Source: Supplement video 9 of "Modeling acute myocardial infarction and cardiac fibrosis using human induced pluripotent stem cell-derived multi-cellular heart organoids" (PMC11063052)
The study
The authors grow two kinds of 3D organoid from human induced pluripotent stem cells: cardiac organoids (COs, mostly cardiomyocytes) and heart organoids (HOs, containing cardiomyocytes, fibroblasts and endothelial cells). They expose them to chemical ischemia (cobalt chloride in glucose-depleted medium), or to this followed by 72 h in medium rich in glucose and calcium (ischemia-reperfusion, IR), and study the consequences.

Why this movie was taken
The caption gives only the video number. From its place in the series and its appearance, it is probably one of the live calcium recordings used to analyse beating. Which organoid type and condition is shown is not stated; ischemia HOs or IR COs are the likeliest by file order, but this is a guess. Green is probably a fluorescent calcium signal; the indicator is not named in the available text. Single panel, several organoids in the field. Beating analysis used 20 s of calcium fluorescence; the movie's own time scale and spatial scale are not given.

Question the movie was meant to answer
Do the organoids show calcium transients and beating movements under this condition, and with what rate, regularity and time course?

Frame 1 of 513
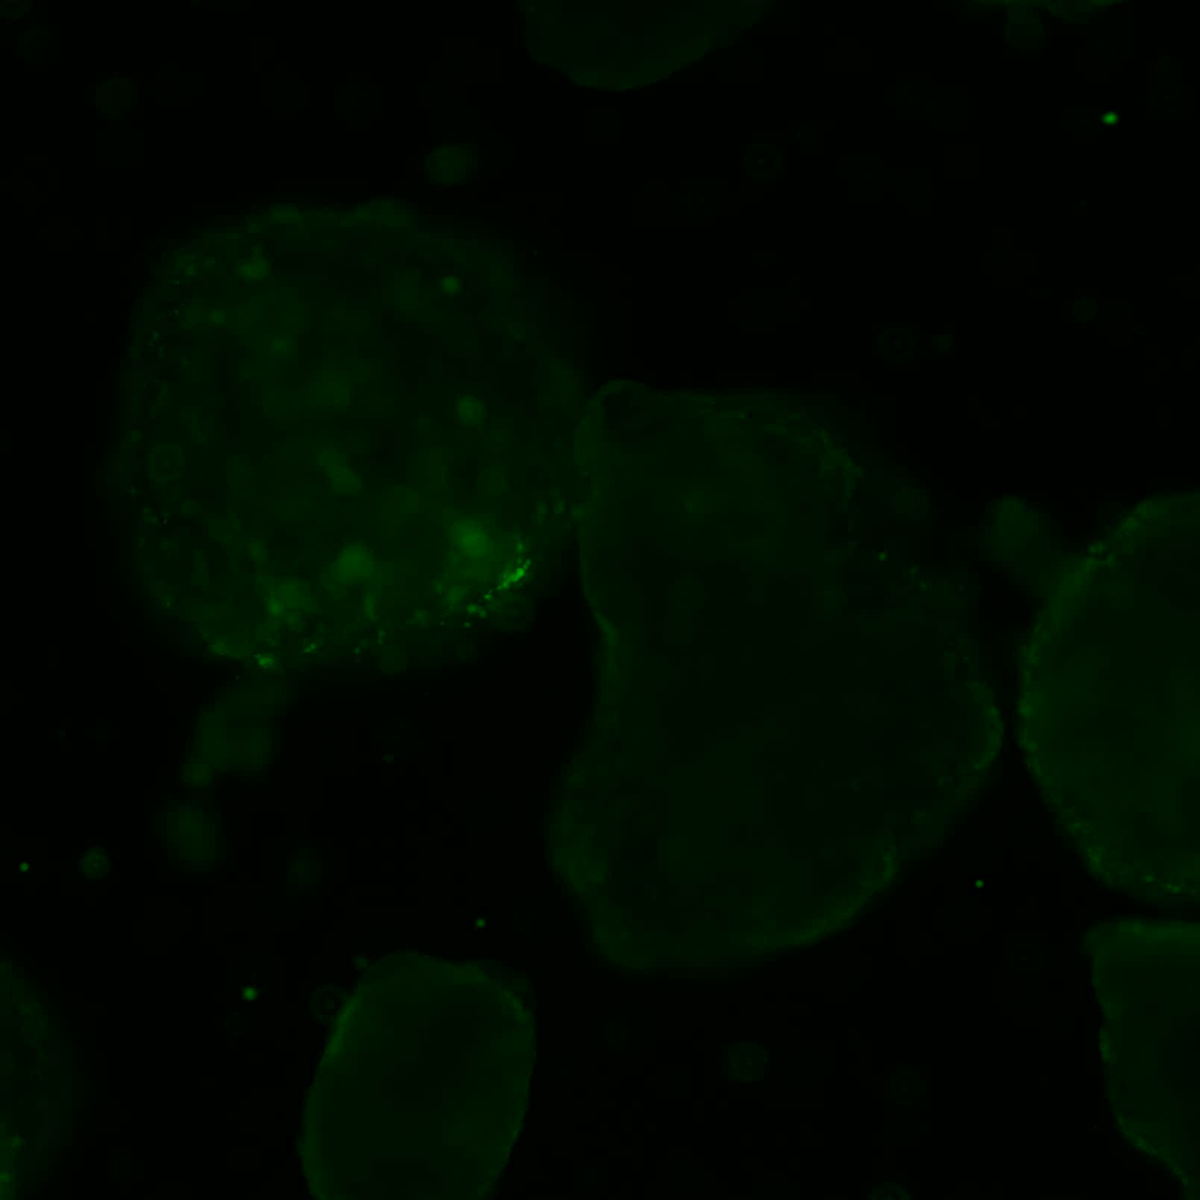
These organoids are small pieces of human heart tissue grown from iPSCs, built mainly of cardiomyocytes, with fibroblasts and endothelial cells as well if they are the HO type. In working cardiomyocytes, each action potential opens L-type calcium channels, and the calcium that enters triggers a larger release from the sarcoplasmic reticulum through ryanodine receptors. Cytosolic calcium rises, myofilaments shorten, then SERCA and the sodium-calcium exchanger clear the calcium and the cell relaxes. Gap junctions spread the excitation, so a well-coupled organoid should flash and twitch as one. The recording probes whether that cycle survives here; ischemia would threaten it by starving the ATP-driven pumps.

The tissue now gives a low signal, probably the calcium indicator near its resting level, although one frame cannot separate diastole from silence. The large bilobed organoid, perhaps two fused aggregates, is uniformly dim, and its neighbours are brightest along their rims, where dye probably penetrates best. The rounded organoid touching it differs: scattered cells and a cluster of puncta along its lower margin stand out. These may be calcium-overloaded or dying cells, or simply cells that took up more dye. Loose cells and small clumps around the organoids have probably been shed.

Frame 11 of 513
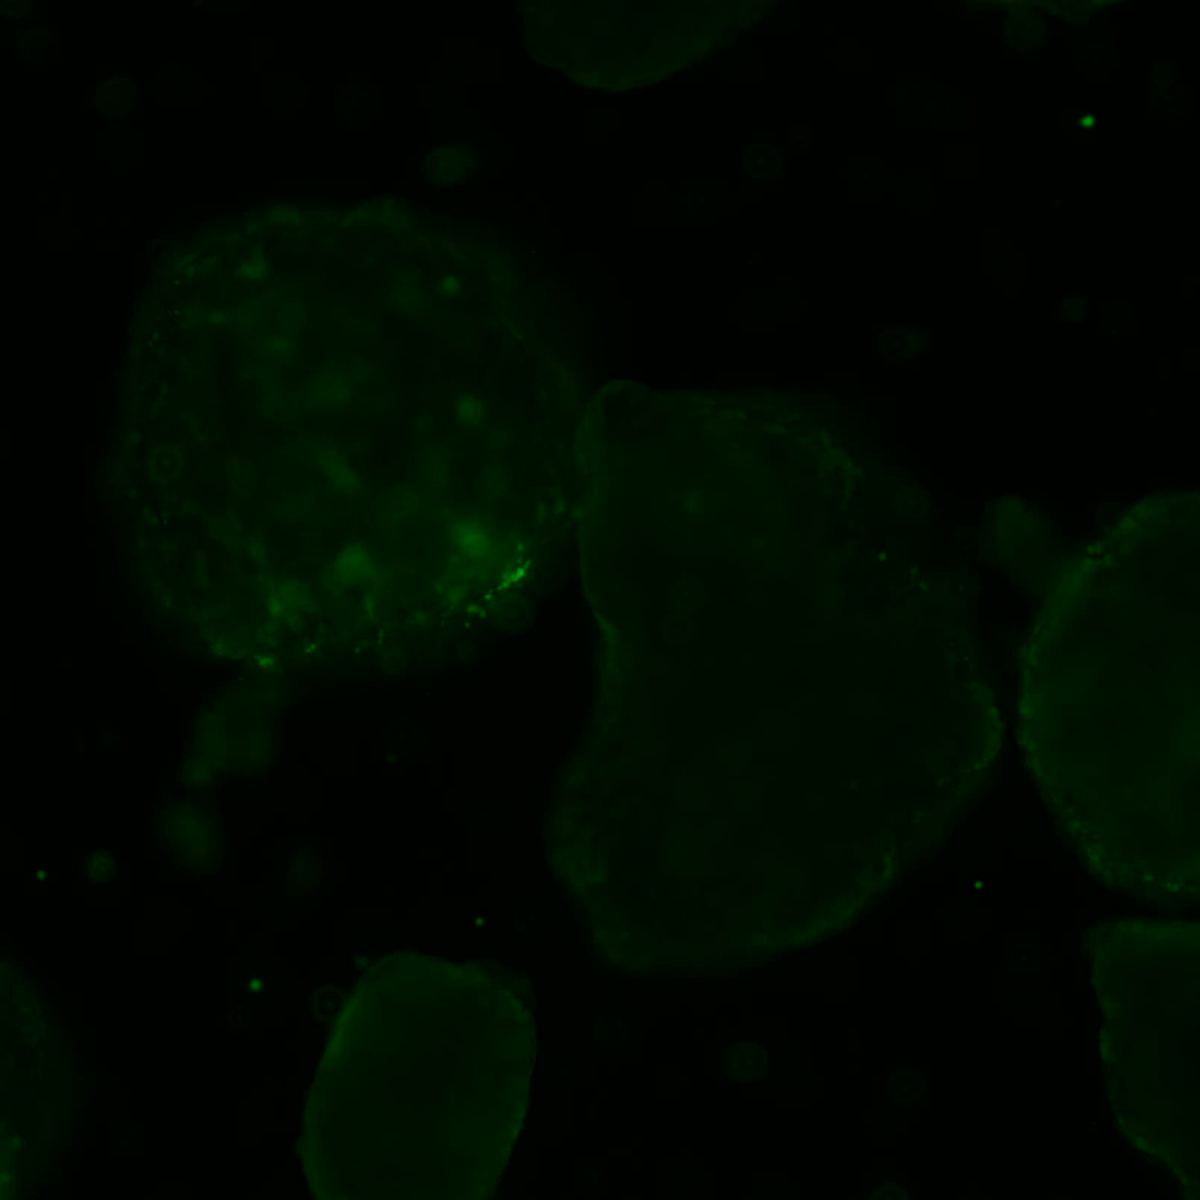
Two tissues already fire calcium transients here while most of their neighbours are in diastole. The rounded organoid brightens across its whole body within the first two or three frames, by roughly a sixth, then fades back by frame 11, so its cells release calcium together and clear it again. The lowest piece of the clump beneath it does the same at almost the same moment. Both therefore contain excitable cardiomyocytes, probably coupled well enough within each piece to fire as one. If the whole clip spans about 20 s, which is a guess, these ten frames cover only about 0.4 s.

Elsewhere the signal slides slowly downward in the small oval organoid, the bilobed organoid's lower lobe and the cut-off organoid at lower right, probably the tail of a beat before the recording began. By frame 11 the oval is just starting to rise.

The rounded organoid's bright cells and marginal puncta keep their places and stay bright between beats. This suggests a sustained state, such as high resting calcium, trapped dye or dying cells, superimposed on a beating tissue. Small particles drift between the organoids, carried by the medium.

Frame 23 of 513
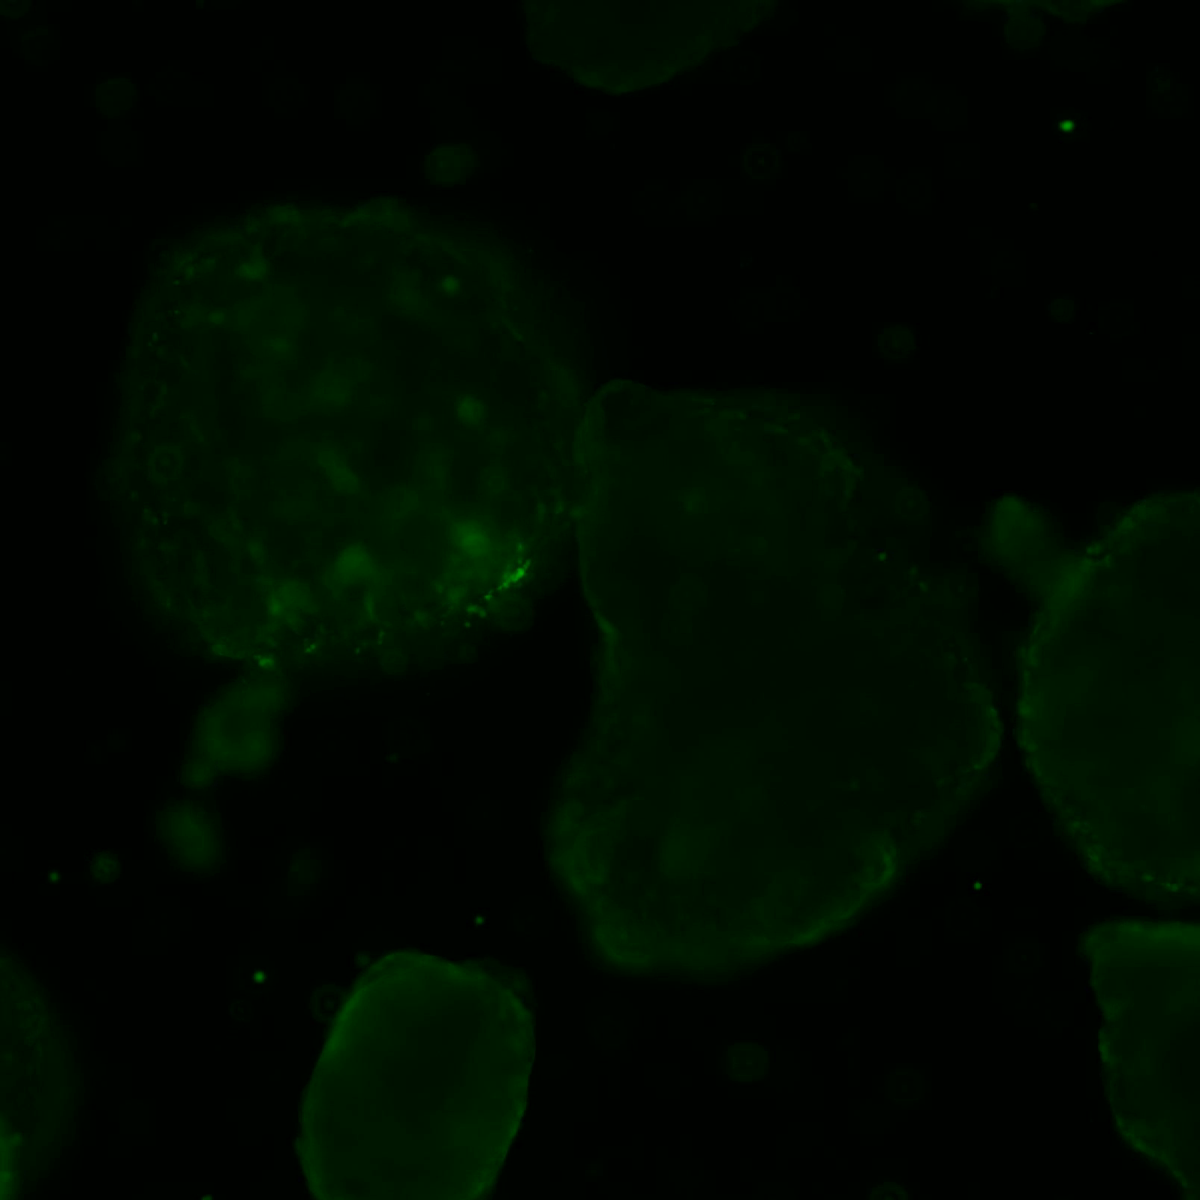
Many of the organoids now fire calcium transients, each on its own schedule, so the earlier quiet was diastole for them. The small oval organoid lights up first, throughout its visible body within about four frames, then fades more slowly. That fits fast ryanodine-receptor release followed by slower clearance by SERCA and the sodium-calcium exchanger. The rounded organoid fires its second transient close behind, about 12 frames after its first, and the upper piece of the clump below it follows. The bilobed organoid's lower lobe and the cut-off organoid at lower right then rise together, and the lowest clump piece and the small clump beside the right-hand organoid come last. The staggered onsets suggest separate pacemakers, as expected without electrical coupling.

Within the bilobed organoid, most of the upper lobe stays dim while the lower lobe rises by nearly half. A small patch inside the upper lobe does brighten with it, by well under a tenth. Excitation may reach an island of muscle there, or this may be light from contracting tissue below the focal plane. The clumps I treated as probably shed material contain living, excitable cells. Any twitch is slight so far.

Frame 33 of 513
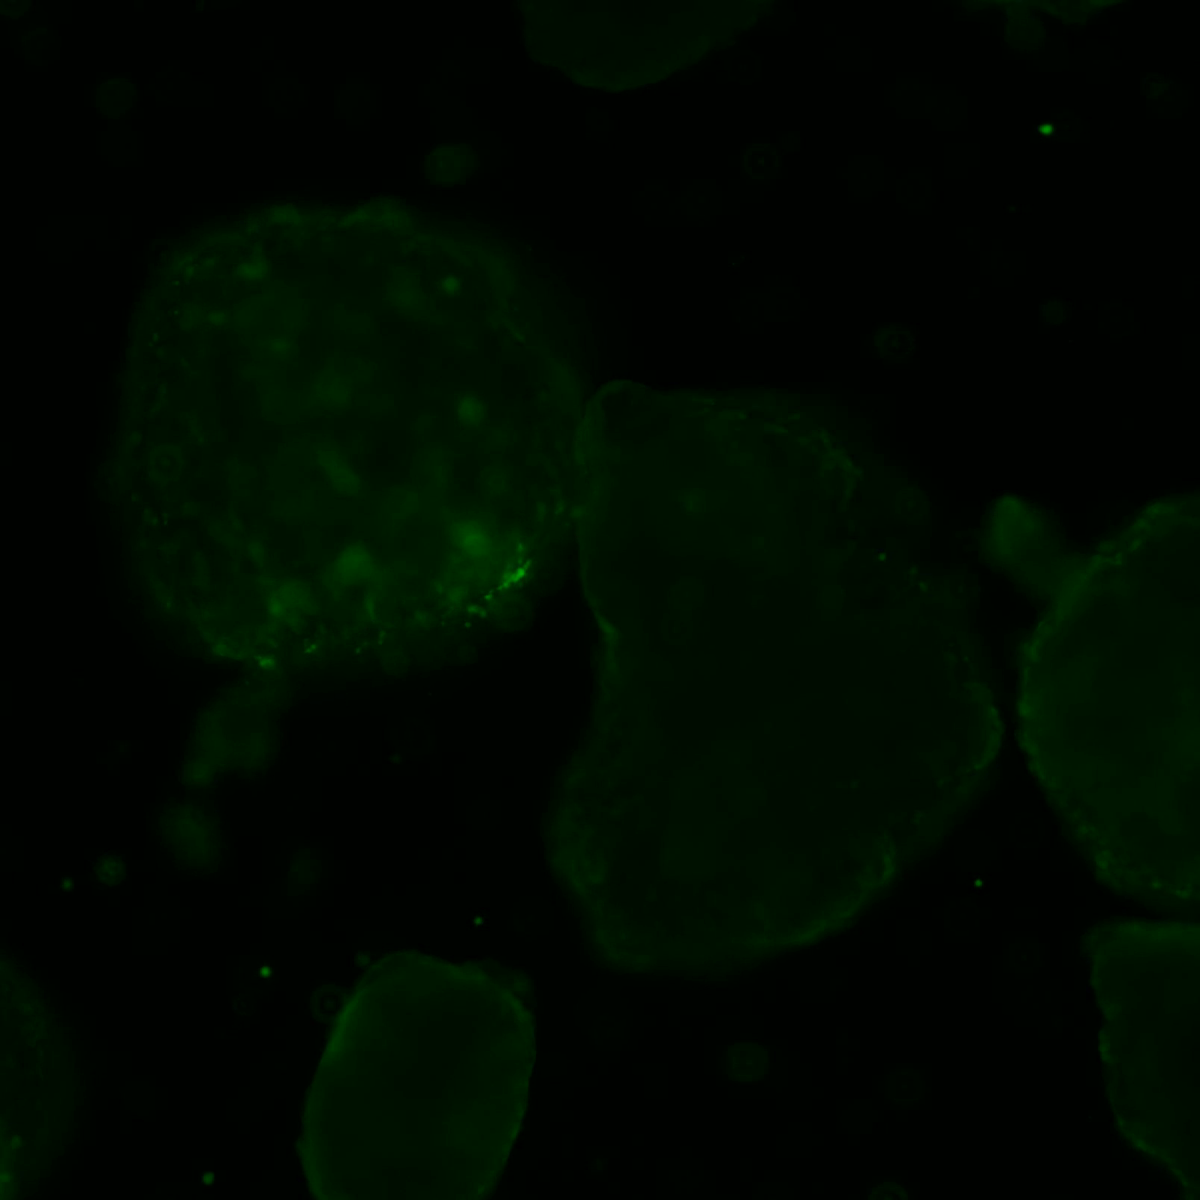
The right-hand organoid now contracts: its calcium rises by about a tenth at frame 25 and its upper and lower margins draw inward along with the rise, shortening its visible height by a few percent. Here calcium release is clearly coupled to myofilament shortening, so at least this tissue has working excitation-contraction coupling. The small clump beside it fires slightly earlier and is still bright.

The rounded organoid fires again at about frame 27 and is already fading, which makes it one of the fastest beating tissues in the field. Its bright cells and puncta stay prominent throughout.

The pieces that fired earlier are clearing calcium from the cytosol. Signal falls gradually in the small oval organoid, the upper clump piece, the bilobed organoid's lower lobe and the cut-off organoid at lower right, without a second rise. This decline is slower than the upstroke, consistent with SERCA refilling the sarcoplasmic reticulum and the sodium-calcium exchanger expelling the rest. Their pumps therefore probably still have enough ATP to work, whatever the treatment. Most of the bilobed organoid's upper lobe has not answered, so local block or non-muscle tissue looks likelier than a mere delay.

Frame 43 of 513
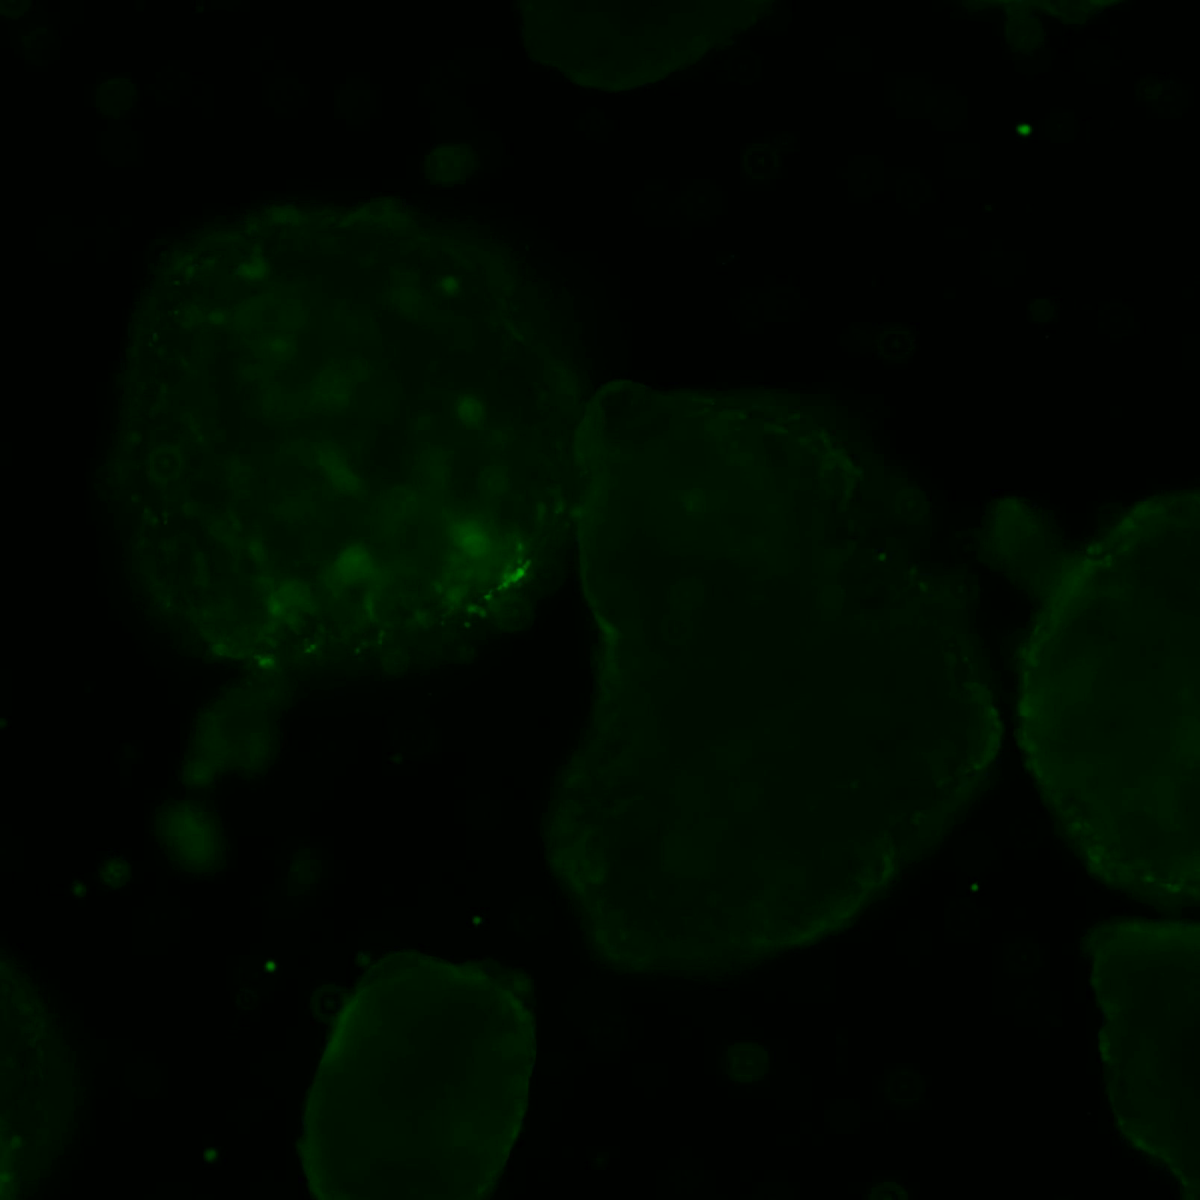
The fired tissues continue returning toward diastole. The right-hand organoid relaxes: its margins move back outward as its calcium falls, completing the contraction that began around frame 25. The small clump beside it dims clearly too, so its prolonged brightness was a transient that started later and decayed more slowly, and its cells can still clear calcium. The small oval organoid fades only slightly further, consistent with the slow tail of calcium removal.

The lowest piece of the clump beneath the rounded organoid brightens again near the end, about 20 frames after its last beat, while the piece above it shows no matching rise. The two pieces are therefore probably poorly coupled and run on separate pacemakers.

The rounded organoid is back near its resting signal and pauses, with no new beat even though its last interval was only about 13 frames, so its rhythm is uneven. Its persistent bright cells and puncta still suggest a sustained state in some cells, but do not distinguish calcium overload from trapped dye. Most of the bilobed organoid's upper lobe stays at rest.

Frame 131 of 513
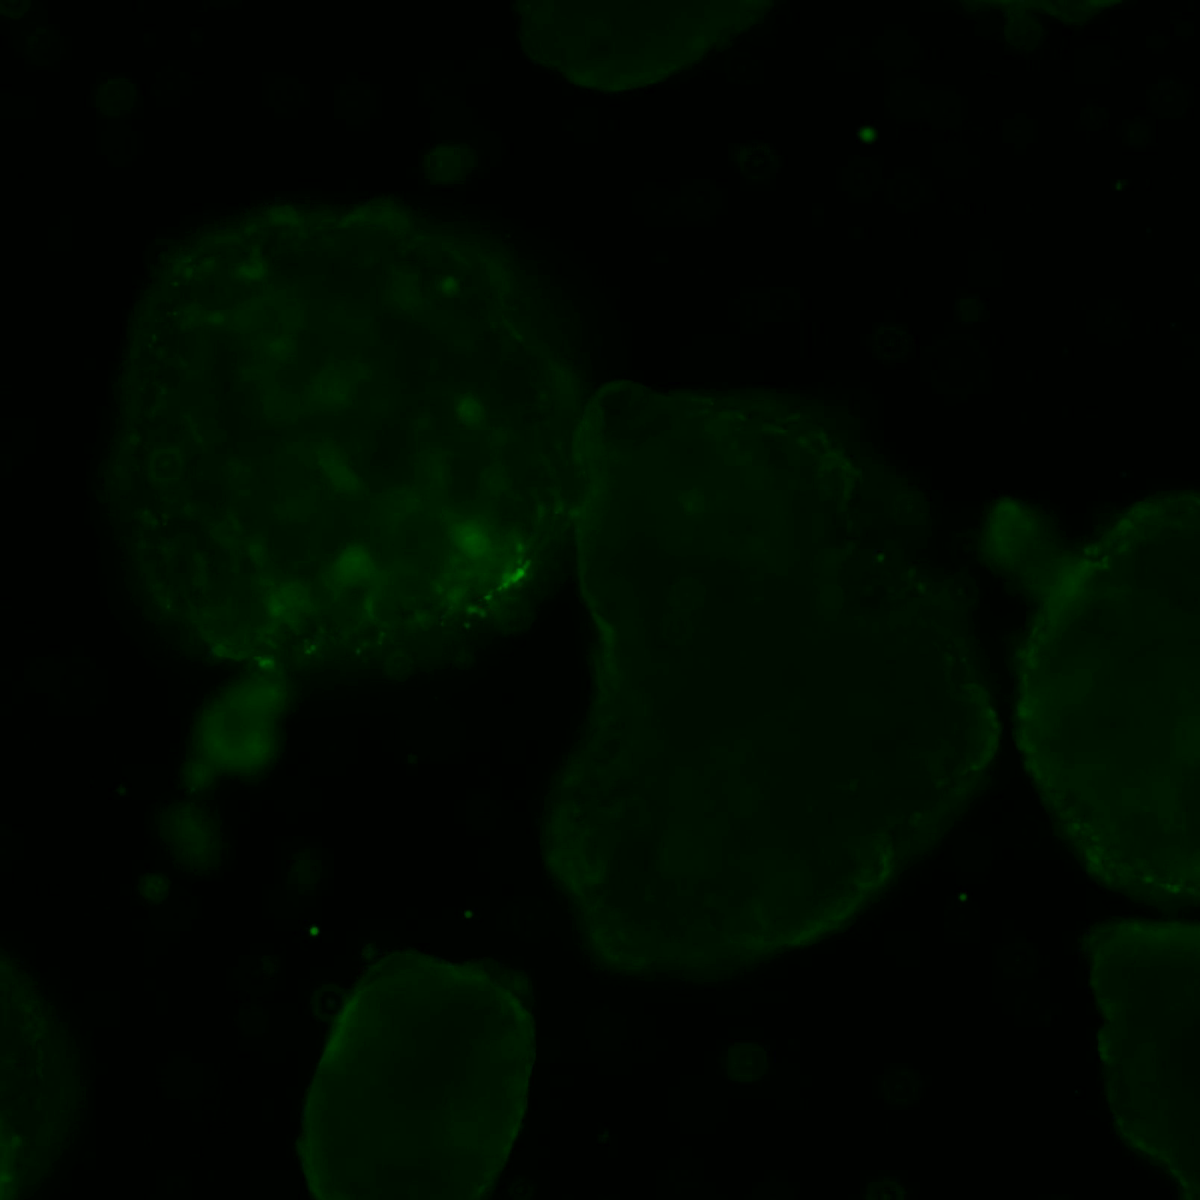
The organoids are beating repeatedly, so excitation and calcium recycling persist from cycle to cycle. The bilobed organoid's lower lobe fires three times, roughly 29 to 34 frames apart, a little slower than once per second if the clip lasts 20 s. The small oval organoid fires only twice, about 45 frames apart, first after a lobe beat and then before one. This unequal rate argues for independent pacemakers rather than conduction.

The rounded organoid is among the fastest tissues: its whole body brightens six or so times here, at uneven intervals of roughly 13 to 24 frames, and recovers each time. Repeated recovery everywhere supports working SERCA and exchanger clearance.

Beneath it, the upper piece of the clump fires with the lower lobe at first and then falls progressively behind it. That piece is bright again now, while the lowest piece is dim after firing shortly before, favouring separate pacemakers.

The right-hand organoid contracts with each of its own calcium rises, its margins drawing in and relaxing about every 40 frames. In the bilobed organoid, only the small patch of the upper lobe brightens with the lower lobe, faintly and on every beat; the rest stays at rest.

